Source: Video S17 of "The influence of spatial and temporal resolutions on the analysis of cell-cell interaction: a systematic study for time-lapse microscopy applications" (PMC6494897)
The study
The authors ask how pixel size and frame rate affect automatic tracking of cells and the measures of motility and cell-cell interaction taken from the tracks, using simulated videos and real co-cultures in microfluidic chips.

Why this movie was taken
It is one of seven regions cropped from the treated ("comparative") co-culture; six others come from the untreated control. The paper does not name the treatment. Human HER2+ breast cancer cells (BT474) and immune cells (PBMCs from healthy donors), seeded at 1:10, are in a 3D collagen I gel. Nothing is labelled: these are greyscale transmitted-light images, with no colour markers. Each crop is centred on one target cancer cell. Single panel, no printed clock or scale bar. Acquisition was every 20 s for 3 h, which fits 541 frames. Acquired at 0.454 µm/pixel; whether the file keeps that scale is unsure.

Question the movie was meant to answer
How do immune cells move around the central target cell, and do they come near it, and for how long?

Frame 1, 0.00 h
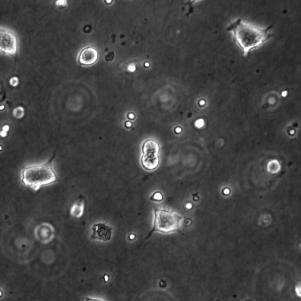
This is a 3D co-culture in which immune cells crawl through a collagen I gel among HER2+ breast cancer cells. PBMCs are mostly lymphocytes, with monocytes and some NK cells. They move by actin-driven protrusion and squeeze through the fibre mesh. When a killer cell recognises a target, it usually slows and holds contact while it delivers perforin and granzymes, so approach and dwell time are useful readouts. The treatment is unnamed, so I assume no mechanism for it.

The central target is a two-lobed body with a waist, probably a cell late in division or a freshly divided pair, though two adhering cells would look the same. Its outline is smooth, with no blebbing. The small, compact, refractile cells are probably lymphocytes; several lie within a few of their own diameters of the target, but none clearly touches it. Larger angular cells grip the matrix through pointed extensions. Other crops of this same field are centred on the left-hand one and on the one below the target, so the authors apparently treat both as target cancer cells too; no label proves it, and BT474 cells are typically rounder. The lower one has small cells close to its edge. A dark, granular body nearby may be a dying cell.

Blurred, ringed cells lie at other depths, so overlap in this projection does not prove contact. A single frame cannot show which immune cells are motile.

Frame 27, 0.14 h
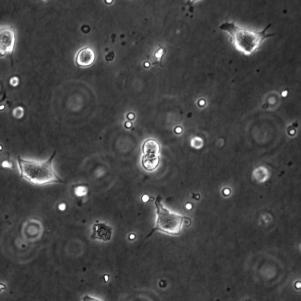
The immune population splits into cells that crawl and cells that stay put. Within about eight minutes, one crawler passes a small stationary cell above the target without pausing and ends elongated. Another leaves the lower edge of the left-hand angular cell and moves away; the point I read there as an extension was probably partly this immune cell. A third moves to that cell's opposite side. Such quick changes of place suit amoeboid, actomyosin-driven migration and brief encounters. The compact cells that hold position, including the pair near the target, may be resting, trapped or dead.

The left-hand angular cell draws its right end into a point, so it is remodelling its grip on the matrix. On the angular cell below the target, a lobed body with its own dark outline works along the upper edge and by about 0.14 h reaches toward a small cell that has just shifted aside. This may be a flattened immune cell lying on the host, or an actin-driven protrusion of the host itself; one event cannot separate them.

The target keeps its waist and smooth outline. One crawler nears its flank but does not touch it; blurred cells passing beside it lie at other depths.

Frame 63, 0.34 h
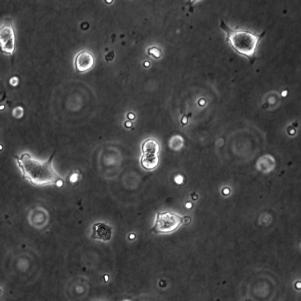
The immune cells now linger at the angular cells rather than at the target. At the left-hand angular cell, one crawler reaches its lower tip by about 0.24 h and stays for roughly six minutes, while a larger one hovers beside it. Another meets the opposite side at about 0.25 h, climbs to the corner and now appears only as a rounded bump, perhaps flattened against the cell or slipped over it. Such dwell allows recognition, but simple adhesion looks the same, and the angular cell stays spread.

Below the target, the lobed body on the angular cell roams: it withdraws its process within minutes, crosses to the host's right side by about 0.21 h, reaches up to a passing crawler near 0.25 h, swings to the upper left by 0.28 h and then blends into the host. A body that changes sides while keeping its own outline is more likely an immune cell crawling over or under the host than a ruffle. The host meanwhile loses its lower-left process and becomes compact, which actomyosin contraction with loss of matrix adhesion would explain; killing is not shown. The crawler it touched moves on toward the target's flank.

A small cell that had held position above the target has shifted and elongated, so stillness need not mean death, unless a neighbour displaced it. The target is unchanged; a rounded cell approaches, slightly defocused, leaving a gap.

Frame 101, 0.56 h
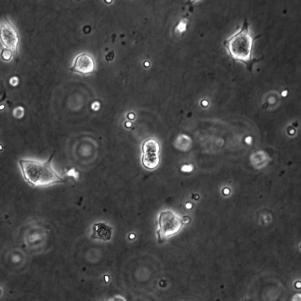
Immune cells now probe the target's surroundings without settling on it. The defocused rounded cell closes almost to the target's upper flank by about 0.45 h, then retreats; depth leaves contact unresolved. The crawler alongside climbs to within about one of its own diameters near 0.39 h, then veers off and backtracks. Such reversals suggest undirected search rather than attraction, though two tracks cannot settle it. The target stays smooth and two-lobed for over half an hour. Furrow ingression usually takes minutes, so a divided or adhering pair looks likelier than active cleavage.

Contacts with the angular cells are closer. On the left-hand cell, the immune cell last seen as a bump slides onto the body as a ridged, dark-outlined patch and crosses toward the lower side by about 0.49 h. At that host's tip, one immune cell departs while another remains, irregular and still protruding, so dwell times differ even on one host. On the lower angular cell, the roaming body reaches toward a small neighbour at about 0.42 h, pulls back and has circled to the far lower side by 0.50–0.56 h, where it protrudes. Both look like immune cells crawling over or under a host, which stays intact.

Farther out, a crawler stretches against a stationary cell, slips around it and leaves within minutes. The round cell at upper left develops a pointed corner, perhaps starting to grip collagen.

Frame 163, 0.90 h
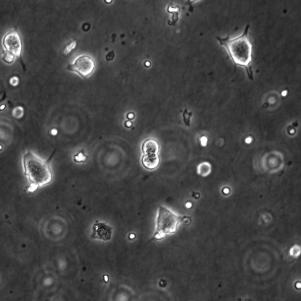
Immune cells emerge from their hosts, and others switch between rest and migration. On the lower angular cell, the roaming body brightens at the right edge near 0.80 h and by 0.86 h comes out at the lower edge as a compact, refractile cell. No crawler had joined this host from outside, so it had probably ridden over or under it from the start. At the left-hand angular cell, the immune cell that crossed it appears at the lower edge by 0.74 h, slips partly back and then hangs at the lower corner, after more than half an hour of contact. That host withdraws its right tip, leaving its lingering immune neighbour behind; the lower host rounds up, then respreads. Neither blebs or collapses, so long contact has not visibly become killing.

Two compact cells that had been still mobilise. One, left of the target, elongates, travels several body lengths, then rounds up again. The other, above and to the right, leaves its position after about 0.78 h and becomes dark, thin and irregular, probably by polarising and flattening.

The target still receives no clear contact. The formerly defocused round cell sharpens as it enters the focal plane but moves away; the nearby crawler overlaps it briefly at 0.73 h, then they part. The target's waist looks slightly sharper, too little to establish cleavage.

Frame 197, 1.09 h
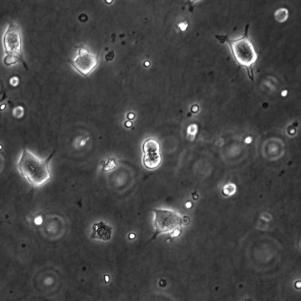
The immune cells alternate between attachment and release, and both riders separate from their hosts as intact crawlers. One peels off the left-hand angular cell after about 40 minutes of contact, drags a thin tail like a uropod by about 0.99 h, then rounds up several body lengths away; the angular cell stays spread and intact. The other clears the lower angular cell at about 1.02 h, which rules out a ruffle, then returns to its lower edge within minutes. At upper left, an elongating crawler reaches the angular cell's top and now sits there as a bump.

Motility is intermittent: the rounded cell left of the target elongates again after 1.03 h, while the thin, dark cell becomes compact and refractile, so its flattening was reversible.

An irregular crawler advances toward the target but remains about a target length away. The target stays smooth, and its waist looks shallower, arguing against progressing cleavage. Smooth round cells at right shift without visible protrusions, so the earlier rounded cell's approach and retreat may have been passive drift rather than probing.

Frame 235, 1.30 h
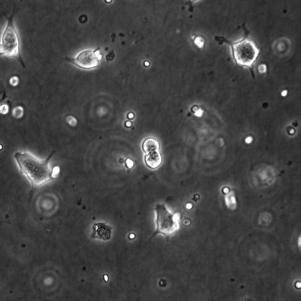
The immune cells now make repeated, sliding encounters instead of attaching once and leaving. The crawler that peeled off the left-hand angular cell turns back, regains its lower edge by about 1.2 h and creeps round to the opposite flank. Another stays at or near the lower angular cell throughout while that cell narrows and withdraws the side facing it; contraction is likely, but the cell was already cycling. At upper left, the bump slides onto its host and spends about ten minutes over or under it, visible as a shifting granular patch, before it comes out at the opposite end near 1.29 h. A smooth round cell crosses the lower side of the upper-right angular cell, reverses and returns by 1.29 h; such back-and-forth travel against one host suggests active crawling rather than drift. The angular cells keep intact outlines.

The irregular crawler changes shape with little net advance at first, then moves faster after about 1.23 h, ending roughly one of its own diameters from the target: the closest clear approach by an in-focus crawler, though only slightly nearer than the one at 0.39 h. The target's two lobes look more distinct, favouring paired cells, although rotation or focus could sharpen the waist.

Above and to the right of the target, another crawler climbs to a stationary small cell and lingers, so dwelling is not specific to cancer cells.

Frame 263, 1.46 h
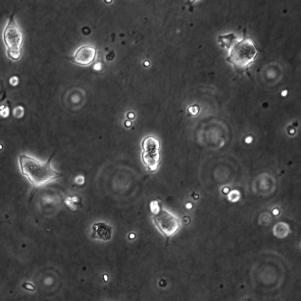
The target now receives its first convincing immune contact. The irregular crawler, which can be followed back to the group that hovered at the left-hand angular cell's tip, closes the gap by about 1.33–1.35 h, slides around the lower lobe, and by 1.43 h lies flattened against its lower pole, making the pair look pointed. It has stayed at least six minutes, and its conforming shape in the same focal plane favours real adhesion over overlap. This could be early synapse formation or just crawling along a surface. The target shows no blebbing or collapse, though lethal damage may take longer to appear.

Elsewhere, encounters remain reversible. The lower angular cell's crawler detaches at its upper edge by about 1.41 h, then returns to its upper tip as the angular cell becomes more compact. The left-hand cell's crawler leaves and becomes lobed, while another passes nearby. At upper left, the crawler that crossed its host bridges to a small dark body beside it, then returns to the host's flank by about 1.41 h. At upper right, a crawler reaches the angular cell and spreads into a dark, angular sheet, probably through strong adhesion. The far-left cell withdraws its lower points; the rounded lobe there may be its own or an immune cell.

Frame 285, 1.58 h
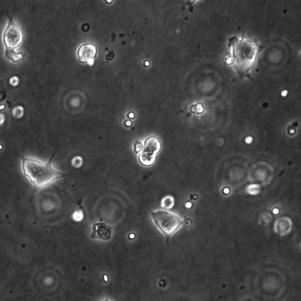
The immune cell keeps its hold on the target but does not stop there, which favours surface crawling over a fixed, stable synapse. From the lower pole it slides to the lower right flank, is lost against the target at about 1.54 h, then a granular bulge emerges on the upper left and stands out beside the waist by 1.58 h. The same cell probably crossed over or under the pair; a bleb is less likely, since the bulge has its own outline. Contact has probably lasted some 14 minutes. The pair tilts meanwhile, perhaps pulled by the crawler, yet both lobes stay intact.

At upper left, an angular cell draws in its points and rounds as a crawler presses onto its lower edge; contraction fits, but cause and damage are unproven. The sheet at upper right quickly re-rounds and slides down its host's side, so its adhesion was reversible. The far-left cell's lobe turns irregular and separates further, suggesting an immune cell. The lower angular cell respreads after its crawler detaches, and the crawler then drifts back toward its upper edge.

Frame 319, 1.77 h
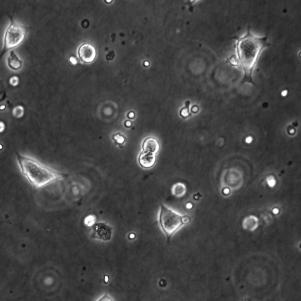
The immune cell lets go of the target, so the first convincing contact ends without visible harm. The crawler slides down from the waist, hangs on by a thin tether at 1.64 h and is free by 1.67 h; its clean departure confirms that the bulge was a separate cell, not a bleb. Contact probably lasted 18–20 minutes. Once free, the crawler throws out several branched protrusions, probably exploratory actin-driven extensions, then compacts nearby. The target pair keeps most of its tilt, easing only from about 30° to 25° relative to its pose before the visit, so it was probably reoriented in the gel rather than recoiling elastically when a pull ended. Both lobes stay intact. In mouse melanoma, most killer-cell contacts are short (median 15 minutes), nonlethal, and can add up over serial visits (PMC8410835), so survival here excludes neither recognition nor later death.

At upper left, the crawler slides around the rounded cell and detaches; its host stays round but smooth. The upper-right angular cell regrows pointed extensions while its crawler stays on its flank, alternately rounding and flattening. The far-left lobe is now clearly a separate cell. The left-hand angular cell's former crawler reaches the granular, possibly dying body, where overlap cannot distinguish contact from uptake.

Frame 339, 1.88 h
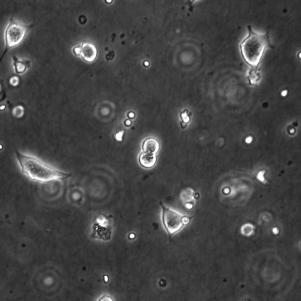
The immune cells re-engage other partners, but the target is not revisited. The crawler to its left smooths into a compact wedge without closing the gap, and both target lobes stay smooth about 12 minutes after release, so no delayed damage is visible yet.

At upper left, the crawler that had detached stretches back to the rounded cell by about 1.81 h and stays pressed against its flank; this repeated contact could reflect recognition or simply adhesion. At upper right, the crawler slides down its host to the lower tip, spreads, and hangs there as an irregular body while the host's lower extension withdraws or is hidden.

The crawler at the granular body climbs onto it from about 1.84 h and turns irregular. A monocyte scavenging a dying cell would fit, but uptake is not shown. Above the target, a crawler's small neighbour switches sides, then the two merge in outline, so the neighbour is probably dragged or overlapped.

The left-hand angular cell lengthens its right tip, still remodelling normally.

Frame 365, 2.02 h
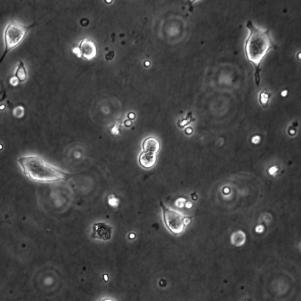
The immune cells mostly release their partners in this interval. The crawler on the granular body slides off and is free by about 1.95 h, leaving that body apparently unchanged, so the scavenging I suggested loses support. At upper right, the hanging crawler detaches around 2.00 h. Its host now shows a long, thin lower process, visible from about 1.95 h as the crawler moved down, so the crawler may have drawn it out by adhesion, or merely uncovered it.

Above and to the right of the target, the small neighbour reappears as a distinct round cell by 1.97 h while its crawler sends out thin branches, so their merging was overlap or brief contact, not engulfment. The crawler left of the target heads away, reaches the stationary pair, then backs off, again showing that contacts are not cancer-specific. Only the upper-left crawler keeps hold of its rounded host.

The target remains smooth and two-lobed some 21 minutes after release, still without visible damage.

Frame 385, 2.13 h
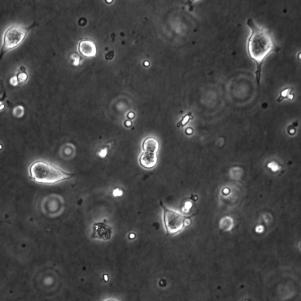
The immune cells keep making short, sliding contacts, and again none involves the target. A crawler descends onto the lower angular cell by about 2.08 h, slides along its upper edge for two or three minutes, then ends against the small neighbouring immune cell; its host stays spread. The upper-left crawler slides round its rounded partner and separates after about 2.08 h, becoming lobed, while that partner remains round and smooth.

At upper right, the released crawler meets another immune cell from about 2.06 h, and they stretch and branch together. Their former host keeps its thin lower process without the crawler, so sustained pulling does not hold it out; it is probably the host's own protrusion or retraction fibre.

The left-hand angular cell withdraws its blunt end but keeps its right tip, becoming a teardrop. Actomyosin-driven rear retraction in a polarised cell would explain this, without implying damage.

The target remains two-lobed and intact about 28 minutes after release. The crawler to its left moves farther away, suggesting no persistent attraction.

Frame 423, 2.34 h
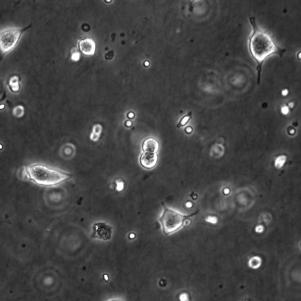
The immune cells again let go of most partners, and the target has no new clear contact. Both its lobes stay smooth about 40 minutes after release. The lower angular cell's crawler leaves the small immune neighbour by 2.21 h and moves off, while the angular cell regains points on its far side. At upper right, the two entangled crawlers separate into rounded cells, so they had not fused. The upper-left crawler returns to its rounded partner by 2.17 h, reshapes against it, then rounds up at its edge; repeated return could mean recognition or confinement.

A slightly defocused body reaches the left-hand angular cell's blunt end by 2.34 h. A round cell was nearing from that side, so this is more likely overlap or contact than a new ruffle.

Two smooth round cells at right travel in opposite directions. That weakens my suggestion of simple shared drift: they may migrate actively with small protrusions, though local flows at different depths remain possible.

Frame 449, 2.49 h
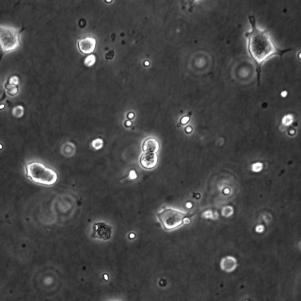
An immune cell is approaching the target again, this time at the lower left. It is the crawler that left the granular body, and probably the one that earlier crossed the left-hand angular cell, so a single immune cell can sample several partners in turn. It stretches around 2.44 h, then contracts into a compact body with a thin rear tail like a uropod, ending less than one of its own diameters from the lower lobe. Polarised actomyosin migration fits, but a gap remains and one advance does not show attraction. Both target lobes stay smooth about 49 minutes after the earlier crawler let go.

The left-hand angular cell withdraws its right tip from about 2.42 h and becomes short and blunt. Its outline stays smooth, so contraction with loss of adhesion is likelier than death. The defocused body at its other end leaves by 2.37 h, so it was a passing cell rather than a ruffle.

The upper-left crawler slides beneath its rounded partner and nearly separates. Another meets the lower angular cell's tip region near 2.44 h, then withdraws within minutes.

At right, a smooth round cell elongates as it passes a stationary cell, then rounds up, while a ringed neighbour travels the opposite way; this strengthens the case for active migration over drift.

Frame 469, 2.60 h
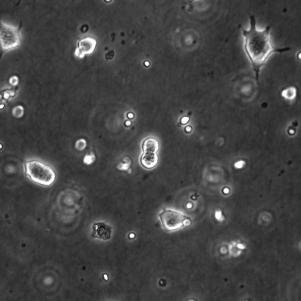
The second approach to the target stalls: the immune cell moves up alongside the lower lobe by about 2.54 h, hardly advances afterwards, and ends irregular with a gap still visible. It is probably extending protrusions while unpolarised, with no evident pull toward the target. Both target lobes stay smooth about 56 minutes after the earlier release.

Immune cells instead meet each other. At lower right, a compact cell that had held position until 2.56 h abruptly mobilises, covers several of its own diameters and reaches a smooth round cell by 2.60 h, whose outline now looks lobed; a third cell, changing focus as it travels, ends beside them. Farther up, a crawler climbs to a stationary compact cell and overlaps it. Chance crowding would explain these meetings as well as signalling.

The upper-left crawler slides around its host and presses closely against it, making the pair irregular; host blebbing is less likely. The upper-right angular cell extends new pointed corners, still actively gripping the matrix.

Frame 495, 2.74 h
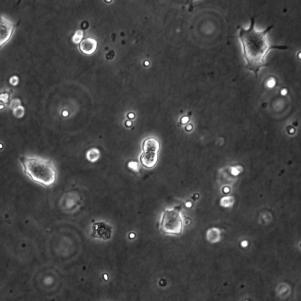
The target is now being touched by an immune cell for a second time, by intermittent probing rather than steady attachment. The cell at the lower left stretches to the lower lobe by about 2.67 h, shortens away by 2.69 h, then reaches out again and tapers against the lobe from 2.72 h. Cycles of actin protrusion and contraction fit this, and so does early recognition. The stall I described was temporary. Both target lobes remain smooth.

The upper-left host is round and smooth once its crawler slides off to its upper side, which rules against the blebbing I considered. The lower angular cell withdraws its right tip and becomes squarer, leaving a small round body behind that fades, probably by going out of focus. At upper right, the host's thin lower process shortens, consistent with a retractable extension of its own. The left-hand angular cell regrows a pointed corner, so it is regripping the matrix.

The lower-right cluster disperses within minutes, favouring chance meeting over lasting adhesion.

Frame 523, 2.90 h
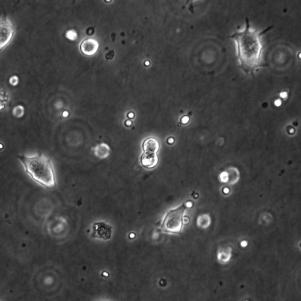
The immune cell moves from probing the target to full engagement. It presses against the lower lobe by about 2.79 h, flattens at 2.82 h leaving a faint tail outside, and from 2.87 h shows only as a bright patch within the lobe's outline. It has probably crawled over or under the lobe, as the first visitor seemed to do; entry into the cell is possible but not shown. Both lobes keep intact outlines, without blebbing.

A second immune cell, long still beside a neighbour above and to the right, mobilises from about 2.79 h. It thins while travelling, then re-rounds by 2.87 h about one of its own diameters from the upper lobe. One such stop cannot distinguish attraction from chance.

The lower angular cell draws out into a taper reaching the stationary small cell, probably polarised adhesion to matrix or neighbour, while a defocused body passes along its opposite edge. The upper-left crawler separates from its smooth host, and the upper-right angular cell loses its rightward process and narrows, consistent with retraction.

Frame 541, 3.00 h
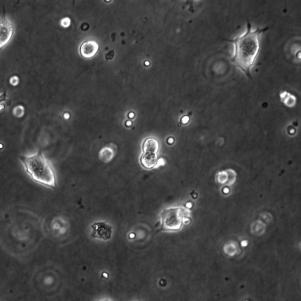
The second visitor crawls back out from the target, so it had been over or under the lower lobe, and the entry I left open is now unlikely. The immune cell emerges at the lower pole by 2.93 h, flattens around to the lower right flank by 2.97 h, and at 3.00 h stretches outward while a narrow neck still holds the lobe. This resembles the first visitor's tethered release: reversible adhesion with actomyosin-driven crawling, though early recognition remains possible. Contact has lasted roughly 13–17 minutes and has not ended. Both lobes stay intact, some 80 minutes after the first release, so no killing is visible, although later death cannot be excluded. The immune cell beside the upper lobe stays still, which weakens the case for attraction.

A smooth round cell reaches the lower angular cell and overlaps it from about 2.95 h, so its broader outline is partly the visitor, and contact is unproven. The upper-left crawler moves away from its smooth host. The upper-right angular cell draws out a lower point, still remodelling its grip.

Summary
Immune cells crawl through the collagen, apparently by actomyosin-driven shape change, alternating between rest, migration and adhesion. For the first 1.3 h they pass the target without clear contact but stay long with the angular cells: one rides over or under the lower cell from the start until it first clears it at 1.02 h, another stays with the left-hand cell for about 40 minutes, and from 1.08 h a third keeps returning to the upper-left cell. A first visitor reaches the target at about 1.33 h, slides over or under it and is free by 1.67 h; the pair tilts by about 30° and keeps most of that tilt well after release. A second probes the lower lobe from 2.67 h, engages by about 2.79 h, and at 3.00 h stretches away while still attached. Contacts with other immune cells are also reversible, so adhesion is not cancer-specific. The angular cells extend and contract repeatedly, probably cycling their grip on the matrix; other crops of the field are centred on two of them, so the authors apparently count these as targets too. The central target stays smooth and two-lobed for all 3 h, which makes active cleavage unlikely and favours paired or adhering cells. No killing is visible; later death remains possible.

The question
Immune cells do come near the target, but intermittently and mostly by passing. Two engage it convincingly: one for about 18–20 minutes, the other for about 13–17 minutes and still attached at the end, so roughly a fifth of the movie. Both slide over its surface rather than holding one spot. Near approaches that stall, reverse or stop short give no evidence of steady attraction, and some neighbouring cells hold immune cells longer than the target does. The movie answers this partly. Frames from 1.33–1.67 h and 2.67–3.00 h show contact, and 1.77 h shows the target intact after release. Projection hides depth, cell types are unlabelled, the second contact is cut off, and one crop cannot reveal a treatment effect.

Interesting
First, both visitors crawl across the target and stretch as they pull away, and the pair is left rotated after the first visit. This could mean that immune cells exert force on a target through mobile contacts. Motile contacts (kinapses) can still last long: human naive CD8 T cells kept them for over 3 h on stimulatory spots (PMC5775504), so sliding does not exclude recognition. I am fairly sure of the sliding and the lasting tilt, unsure of the force. Confocal imaging with membrane and actin labels, traction microscopy and a calcium reporter would test it.

Second, single immune cells sample several partners in turn. The first visitor came from the tip of the left-hand angular cell; the second had climbed the granular body and, probably, crossed the left-hand cell. The target's two visits lie about an hour apart, whereas sublethal hits in mouse melanoma summed best at intervals under 50 minutes (PMC8410835). I am confident of the track from the granular body, less so where riders were hidden. Nuclear labels for tracking and a membrane-damage reporter would test whether visits add up.

Third, several long-still immune cells suddenly mobilise, including near 0.78, 2.57 and 2.79 h, so stillness does not mean death and short recordings may misclassify cells. Angular cells also withdraw and regrow processes, but some early apparent protrusions were probably riding immune cells, so outline changes alone overstate host activity. Viability and subset dyes, PBMC-free gels and a HER2 label would separate these.

